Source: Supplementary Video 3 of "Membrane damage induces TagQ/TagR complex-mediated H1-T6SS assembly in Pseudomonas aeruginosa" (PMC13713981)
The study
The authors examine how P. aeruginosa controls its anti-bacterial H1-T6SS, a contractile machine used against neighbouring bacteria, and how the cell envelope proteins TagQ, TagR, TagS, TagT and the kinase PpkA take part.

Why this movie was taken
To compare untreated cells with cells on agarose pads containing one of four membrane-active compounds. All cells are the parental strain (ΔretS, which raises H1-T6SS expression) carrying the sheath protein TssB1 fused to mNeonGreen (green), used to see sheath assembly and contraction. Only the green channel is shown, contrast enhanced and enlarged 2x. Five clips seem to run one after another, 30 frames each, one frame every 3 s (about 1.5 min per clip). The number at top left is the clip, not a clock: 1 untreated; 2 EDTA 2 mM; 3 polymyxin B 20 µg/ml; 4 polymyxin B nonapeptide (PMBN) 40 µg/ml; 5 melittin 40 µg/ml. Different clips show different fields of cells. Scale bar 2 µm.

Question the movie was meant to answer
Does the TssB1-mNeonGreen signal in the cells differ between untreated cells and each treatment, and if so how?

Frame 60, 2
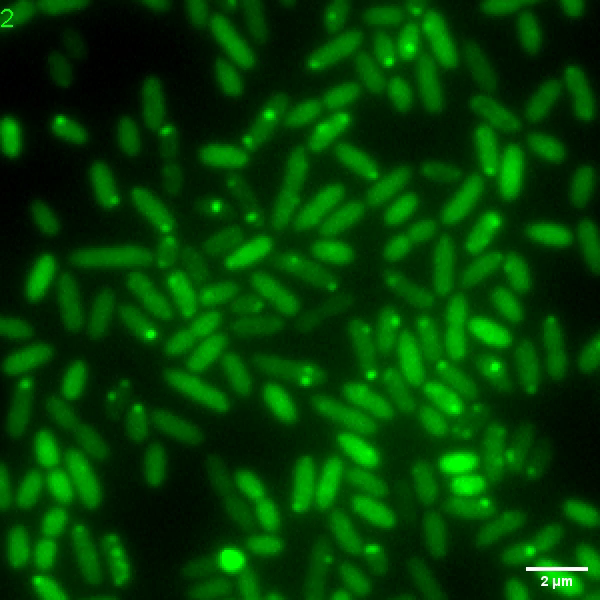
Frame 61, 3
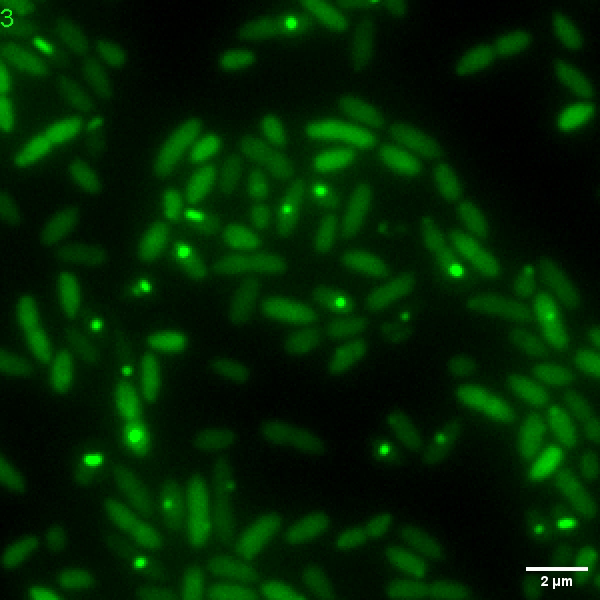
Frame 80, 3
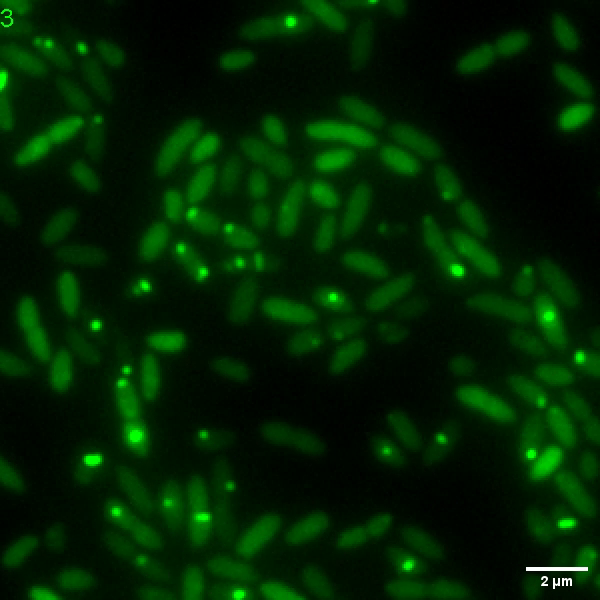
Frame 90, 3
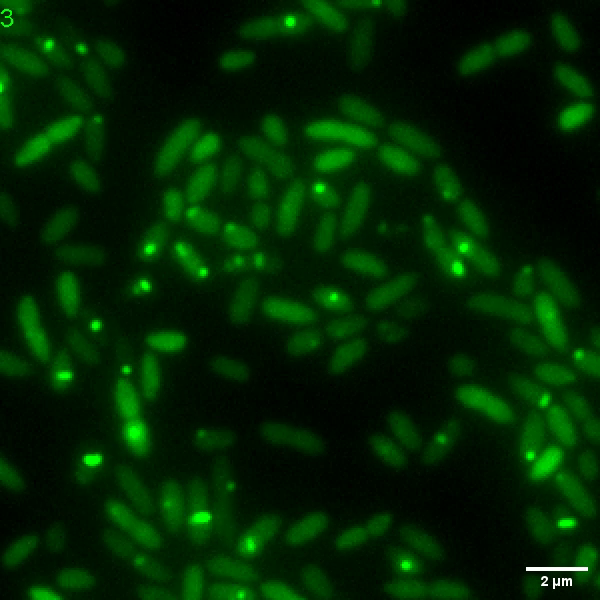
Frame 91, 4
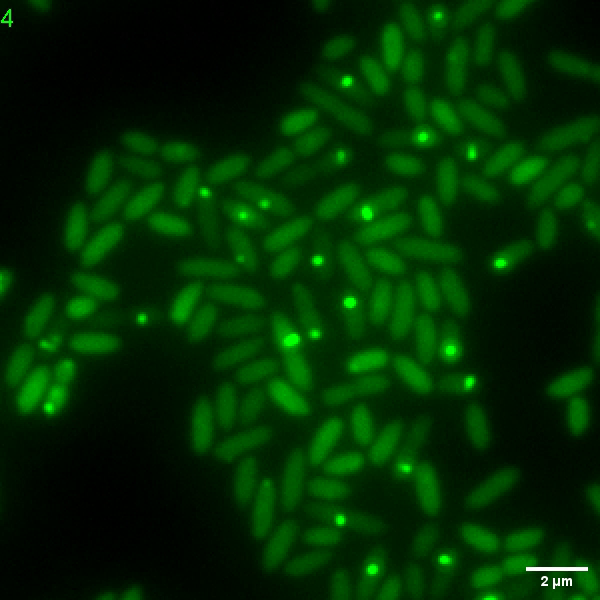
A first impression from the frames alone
One cell loses almost all its soluble TssB1 within about 9 s, around the time a focus appears, and does not refill. The cell is evenly lit up to frame 73. At frame 77 it has a weak focus but still a clear body. By frame 80 the body is nearly dark, with only a dot and a short bar left in the same outline, and it stays that way to frame 90. Both assemblies look modest beside other foci in the field, so recruitment alone may not account for the lost signal. My inference is that polymyxin B (known to breach the inner membrane) or a neighbour's hit let soluble subunits leak out while polymerised sheath stayed behind. If so, the movie catches the origin of the dim cells with frozen foci, and a single static frame would miscount such a cell as a strong responder. The focus appearing before the darkening is intriguing: sheath assembly may be the last act before the inner membrane fails. Only one clear event was seen.

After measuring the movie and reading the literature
A cell dims because its sheath used up TssB1
The bacterium that goes dark shows no measurable loss of sheath protein: over about 12 seconds the diffuse green signal moves into bright assemblies while its total brightness holds, as in all 11 such cells of the same clip.

The first reader noticed a real event but explained it wrongly. Membrane integrity cannot be tested here: there is no dye, no second-colour marker and no raw data. What can be tested is whether the sheath protein left the cell, and it did not measurably.

In the polymyxin B clip one long cell stays smooth to frame 76. A focus appears in frame 77, a second assembly starts at the upper membrane in frame 78 and crosses the cell by frames 80-81, and the body dims over the same frames. The right end loses 57% in 12 s; all signal outside the foci falls about 30%, a figure that includes focus blur. 'Almost all' is too strong.

I integrated the whole cell, the test the reader named. Normalised to 30 focus-free cells, the total is 66.1-69.0k before and 68.1-69.1k after; a second mask agrees. The focus regions gain 12.4k while the rest loses 10.6k. Had that leaked, the total ratio would be 0.83. No pixel in the cell is clipped.

The event is not unique. In the same clip 11 of 11 cells that dimmed with a growing focus kept their total (1.00-1.10). Across usable clips 56 of 60 did, and 10 of 10 without clipped pixels; the four exceptions (0.86-0.88) all had clipped foci. Totals tend to exceed 1, so a leak of 5-8% could hide. One untreated cell in Video 1 emptied further, from 61 to 22 in its far half, and refilled in 21 s as its focus dissolved. Counting only its focus-less half gave 0.40, showing that the method can report a loss.

The target did not refill, but had only 27 s left; five cells in its clip refilled in 21-42 s, and the six that did not all dimmed late. Slow recycling is therefore unsupported.

Some cells do fade without a focus: 12 of 18 such dimmings lost total signal, none of them in the polymyxin B clip. Those viewed fade gradually in a patch of untreated cells; the cause is unknown. No such dimmings were detected with PMBN or melittin.

Fig. 5A,B count firing events for this movie, but the images were unavailable; the passages read say nothing on dimming. PMC5511345 already proposes that available soluble subunits limit sheath growth in V. cholerae. What is left is a balance sheet for P. aeruginosa, plus a caution: a dim body beside bright foci is not by itself a sign of leakage.

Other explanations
1. Inner-membrane leak as main cause (about 2%). For: polymyxin B can damage the inner membrane (established); target does not refill. Against: total ratio about 1.02 normalised, against 0.83 expected; 11 of 11 in the clip. A small leak of 5-8% is not excluded.
2. Tilt or lost focus (about 1%). Against: outline and place kept, total held.
3. Bleaching or display scaling (about 1%). Against: 30 reference cells changed by a few percent, slightly upward, over frames 76-82.
4. TssB1 aggregation in a damaged cell (a few percent); would conserve the total too. For: assemblies persist to frame 90. Against: the second grows from membrane to membrane in about 9 s. Not separately testable here.

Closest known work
Nearest: PMC5511345 (opened, passages), V. cholerae spheroplasts: sheaths grow from soluble subunits, and cells with many sheaths assemble more slowly, so available subunits may limit speed. Same: a finite soluble pool shared with sheaths. Differs: organism; per-cell fluorescence balance not found in passages read.
PMC11881912 (opened, passages): P. aeruginosa TssB1-mNeonGreen, AFM, polymyxin B and PMBN, repeated assemblies. Differs: pool depletion not found in passages read.
PMC6657622 (opened, passages): P. aeruginosa TssB from a cytosolic pool, assembly then disassembly; reports never more than one sheath per cell, whereas this cell has at least two assemblies.
PMC6745524, PMC11323562 (opened): nothing relevant by the words searched.
PMC4239648 (abstract only): ClpV disassembles contracted sheath for reuse.
Left as new: only the per-cell balance sheet in P. aeruginosa, a quantitative detail of an expected process.

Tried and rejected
Against or unresolved: (a) 4 of 60 focus-linked dimmings had total 0.86-0.88, all clipped. (b) Dimmings without a new focus: 18 in usable clips, 12 with total below 0.9 (8 in Video 1 clip 3, 1 in Video 1 clip 6, 3 in EDTA), 0 in the polymyxin B clip. One is half of a split cell. A patch containing two in untreated Video 1 clip 3 was viewed: adjacent cells fade gradually together over the clip, unlike the target's 12 s step; cause (focus, drift, real loss) unknown. The 3 EDTA cases were not inspected, and that clip has a field-wide brightness change of 0.81 to 1.20. So the data do not show that no cell ever loses TssB1. (c) Focus-birth totals reach 1.67 in some clips: these support 'no loss', not exact conservation. (d) EDTA: bodies of 32 focus-bearing cells rose 1.85-fold against 1.38 in 51 focus-free cells, totals equal (1.36, 1.39); consistent with refill. (e) PMBN and melittin clips: 0 focus-linked dimmings detected, so no claim there. (f) Video 1 clip 9: rejected as noise.
My earlier suggestion of slow recycling under polymyxin B was tested and withdrawn.

